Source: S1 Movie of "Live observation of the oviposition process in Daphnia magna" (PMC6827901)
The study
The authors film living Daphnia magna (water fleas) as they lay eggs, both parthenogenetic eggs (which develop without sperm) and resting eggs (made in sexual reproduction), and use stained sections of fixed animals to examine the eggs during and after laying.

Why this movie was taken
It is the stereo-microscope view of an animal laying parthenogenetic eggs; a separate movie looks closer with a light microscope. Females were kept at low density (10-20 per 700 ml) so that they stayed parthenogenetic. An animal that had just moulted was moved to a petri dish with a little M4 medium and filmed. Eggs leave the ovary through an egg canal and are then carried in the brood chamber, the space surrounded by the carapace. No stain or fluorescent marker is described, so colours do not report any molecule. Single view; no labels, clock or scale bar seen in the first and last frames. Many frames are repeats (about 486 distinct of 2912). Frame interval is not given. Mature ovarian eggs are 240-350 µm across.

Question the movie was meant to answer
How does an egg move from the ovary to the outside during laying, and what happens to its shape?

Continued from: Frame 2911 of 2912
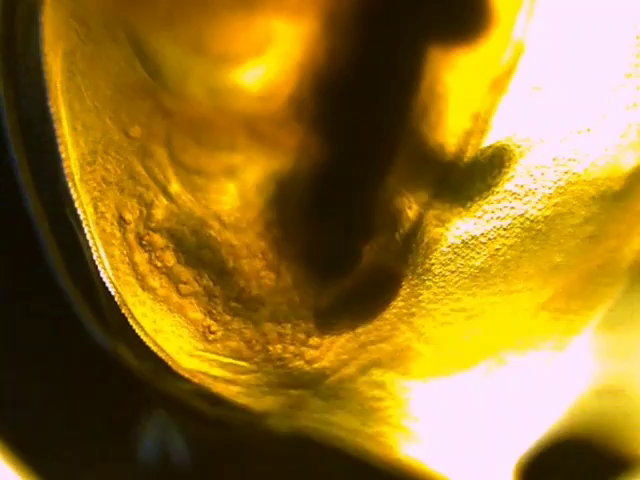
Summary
A freshly moulted *Daphnia* moves yolky eggs from her ovary into the brood chamber, one after another, through an outlet too narrow to resolve. No frame interval is given, so times are frame numbers. At frame 1 only a speck of the first egg lay beyond the ovary's posterior tip. It became an oval bead by frame 313, a longer slanted oval by frame 943 and a bent sausage by frame 1939, its front advancing while its rear stayed at the outlet. Its visible area grew smoothly and faster with time, which fits sustained pressure forcing soft cytoplasm through a resistant canal; no squeezing wave was seen. Meanwhile the hindmost oocyte drained: its compartment at the ovary's tip shrank by about two thirds and turned translucent between about frames 1400 and 2306, and the yolk ahead moved up to fill the tip by about frame 2360. Pale granules streaming forward from about frame 1930 show inflow at the egg's rear. The tail left the outlet after about frame 2360, and the egg came free at about frames 2521-2536. It then folded and slid headward between trunk and carapace until frame 2911, without becoming a sphere. A second egg appeared at the same outlet by about frame 2400 and was a thick, slanted oval, still attached, at the end.

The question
The movie answers this largely. Frames 313-1939 show the egg emerging gradually, as a bead, then an oval, then a sausage curving around the ovary's tip, while its compartment in the ovary empties. The part outside is much narrower than the ovary, and contents flow forward inside it, so the egg deforms strongly and passes as a stream of cytoplasm. The second egg repeats the bead and oval stages. Release is seen between frames 2521 and 2536, and frames 2536-2911 show headward transport through the brood chamber with continued bending. The canal, the shape inside it and the driving force are not resolved here; the companion light-microscope movie shows a short granular neck joining the ovary's tip to the emerging egg. Rounding up is not seen, and the movie shows arrival in the brood chamber, not departure from the animal.

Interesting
1. Eggs follow each other directly. The next oocyte's yolk reached the tip as the last one drained, and the second egg appeared before the first was free. It reached the length the first had at frame 1357 in about 500 frames, more than twice as fast if frames are evenly spaced. The first egg may have opened the canal, or pressure may have risen. Confidence in a second egg is high, in the rate moderate. Time-stamped filming of a whole clutch would test this.

2. The first egg still bends after release, suggesting that its envelope stiffens only later. Egg membranes are reported to harden rapidly after ovulation in daphnids (PMC4228505), so the movie may catch a brief soft period. Confidence is moderate, because rotation can mimic bending. Filming from two angles and indenting eggs at set times after laying would test this.

3. Extrusion never visibly followed limb movements or a travelling squeeze, and the yolk ahead moved backward as the hindmost oocyte emptied. Tonic ovarian contraction or body-fluid pressure, perhaps linked to moulting, could drive it. Confidence is low, because repeated frames obscure rates and the opaque ovary hides its wall. Muscle-relaxing drugs, pressure measurements and actin staining of the ovary wall could separate these.

